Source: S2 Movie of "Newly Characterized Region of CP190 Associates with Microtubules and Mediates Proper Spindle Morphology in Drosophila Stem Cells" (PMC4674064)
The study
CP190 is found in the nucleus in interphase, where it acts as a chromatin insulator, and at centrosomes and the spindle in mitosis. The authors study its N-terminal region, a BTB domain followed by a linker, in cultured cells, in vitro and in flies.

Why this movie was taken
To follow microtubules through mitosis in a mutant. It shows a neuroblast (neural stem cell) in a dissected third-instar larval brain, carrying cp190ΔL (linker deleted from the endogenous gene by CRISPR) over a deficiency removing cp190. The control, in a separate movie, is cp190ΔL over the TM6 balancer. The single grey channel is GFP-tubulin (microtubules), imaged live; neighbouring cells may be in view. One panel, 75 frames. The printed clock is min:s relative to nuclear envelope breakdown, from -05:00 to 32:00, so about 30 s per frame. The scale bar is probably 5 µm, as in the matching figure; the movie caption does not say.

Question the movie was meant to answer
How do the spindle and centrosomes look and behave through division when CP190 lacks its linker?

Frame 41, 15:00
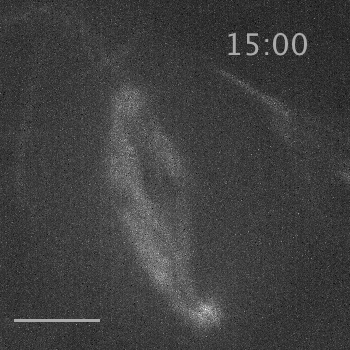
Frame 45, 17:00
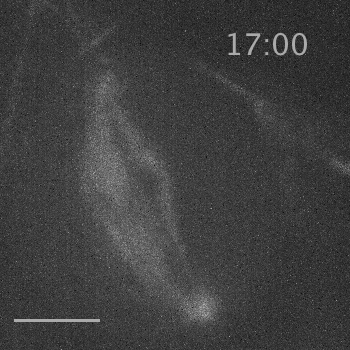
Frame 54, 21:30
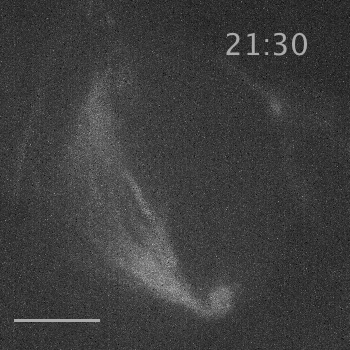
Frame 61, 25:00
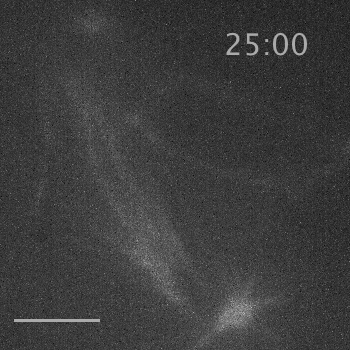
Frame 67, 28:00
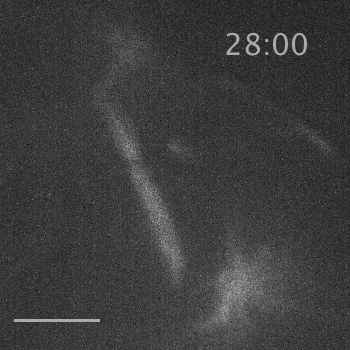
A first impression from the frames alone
The spindle appears to lengthen along its own arc before its poles move apart, as if it buckles. Seen: between 20:00 and 22:00 the pole-to-pole distance stays near 14 µm (if the bar is 5 µm), yet the fibres change from almost straight to a deep C. Traced by eye along the fibre mid-line, the arc grows from roughly 14 to 17-18 µm in these two minutes. That is about as fast as the later pole separation (about 1.7 µm per minute from 22:00 to 24:00). Inference: elongation by antiparallel sliding may begin around 20:30 to 21:00 and go into bending because the poles are held in place, for example by the cortex. The poles part only afterwards. If so, pole distance alone dates anaphase onset a minute or more too late, and the deepest bow is a sign of axial compression rather than only of centrosome misplacement. The main weakness is the dim upper pole: a hook already hidden in depth at 20:00 would make the arc growth partly false.

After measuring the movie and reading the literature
Curved spindle bows out as anaphase begins
In 1 of 2 filmed mutant fly stem cells the curved spindle bows sharply outward just as its middle thins and before its ends move far apart, but whether it truly lengthens or buckles cannot be told from flat images in which its upper end leaves focus.

First, what could not be tested: no movie has depth, chromosomes or membrane, so neither true spindle length, anaphase onset nor pinned poles can be shown. The one replication possible, the other mutant movie, did not show the mid-line bow. The claim rests on 1 of 2 mutant cells.

In that cell the bowing is plain. From 20:00 to 22:00 the hand-guided contour rises from 14.1 to 18.7 µm while pole distance stays at 13.8-14.7 µm, and the bow deepens from 1.0 to 4.8 µm. A brightness profile across the middle, which needs no tracing, moves outward too (outer edge 2.5 to 6.3 µm).

The amount of lengthening is insecure. A tracer with generic starts gives 14.4 to 16.9 µm, with a range of 15.1-19.6 at 22:00. The upper pole is distinct until about 17:30, is lost, and returns as a hook at 21:30-22:00; faint material lies beyond the traced tip at 20:00. The contour fell from 15.4 to 14.1 µm between 17:00 and 20:00, and long before anaphase it swung between 14.3 and 11.2 µm. Hidden depth can therefore fake up to about 3 µm.

Projection alone is not fully satisfying. A rigid roll would need about 75 degrees and a metaphase contour of 17-19 µm, longer than the control's 13.6-14.6 µm, though the other mutant already reached 17.4 µm. Total signal does not rise. The midzone thins during the same frames, also along the contour (1.29 to 0.51), and an inner bundle shows a free end (by eye). Bowing thus coincides, in this cell, with what is probably anaphase onset, about a minute before pole distance clearly leaves its earlier range.

In the second mutant the bow is unchanged across midzone thinning; its outer bundles spread, but they had spread as much earlier. The control stays straight. The lower pole moves only about 0.3 µm relative to a landmark until 21:30, which fits a held pole but does not prove one. Compression, splaying and sideways pulling remain untested alternatives.

The source reports curved spindles (5/8 versus 2/11), detached centrosomes and presumed force imbalance; Fig 8C skips this interval and nothing is plotted. Bending of elongating anaphase spindles is known in worm oocytes and in compressed yeast spindles. What is left as new is only the order, bow then separation, in one neuroblast.

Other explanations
1) Mostly projection/focus: a bent spindle rolls or tilts and its hidden upper hook enters the plane (about 35%). For: pole lost before and regained during the event; arc swings of about 3 µm without anaphase. Against: a rigid roll from bow 4.8 to about 1.1 needs about 75 degrees and a metaphase contour near 19 µm (near 17 with the generic tracer), versus 13.6-14.6 µm metaphase chords in the straight control; integrated signal does not rise (624, 657, 642, 664, 601, frames 51-55); no abrupt stage-focus change then. The other mutant, S3, reached a traced arc of 17.4 µm before its midzone thinned fully, so a long mutant metaphase contour is not excluded, which weakens the first objection.
2) Splaying of outer bundles without compression (about 15% alone, probably contributes). For: width 4.0 to 5.1 µm MAIN, 4.9 to 7.2 µm S3. Against: in MAIN the inner edge also moves outward (-1.7 to +1.2 µm).
3) Sideways pulling or hinge motion of loosely attached centrosomes: inseparable here.
4) Buckling against pinned poles: untested.

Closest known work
Nearest: PMC10775986 (opened at passages): C. elegans meiotic spindles lacking two crosslinkers elongate faster and bend into a U in anaphase B, dependent on myosin. Same: bending during anaphase elongation after loss of microtubule-binding factors. Differs: oocyte meiosis, cortical contraction, no bow-before-separation claim.
PMC12871194 (opened at passages): S. pombe spindles bend/buckle under compression from nuclear envelope or optical trap. Same: restrained elongating spindle buckles. Differs: closed mitosis, direct force tests.
PMC3080273 (opened at passages): Drosophila S2 anaphase A/B by pole distance; no curvature in passages read.
PMC10047693 (review, opened at passages): asp neuroblasts with detached centrosomes; no anaphase buckling in passages read.
PMC4290452 (title and opening only): fission yeast spindle elongates against compression.
PMC4674064 is the source.
Left as new: only the order bow first, pole separation later, in one neuroblast.

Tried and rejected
Threshold/geodesic tracing lost the upper half after frame 53. First waypoint fit zigzagged at frames 55-58 and gave too-long arcs. Generic-start tracing remains sensitive to its start and follows inner bundles at 22:00; reported as a counter-measure because it halves the growth. Upper-pole blob score did not separate in-focus from lost frames, so pole loss is by eye. Replication in S3: against a mid-line bow; the earlier impression that it repeats weakly is withdrawn. Pole contact with the cortex could not be judged from cytoplasmic haze. Background registration is unreliable after frame 56, and the landmark itself moves after 22:00. S3 profiles after frame 40 jump to single bundles and were not used.

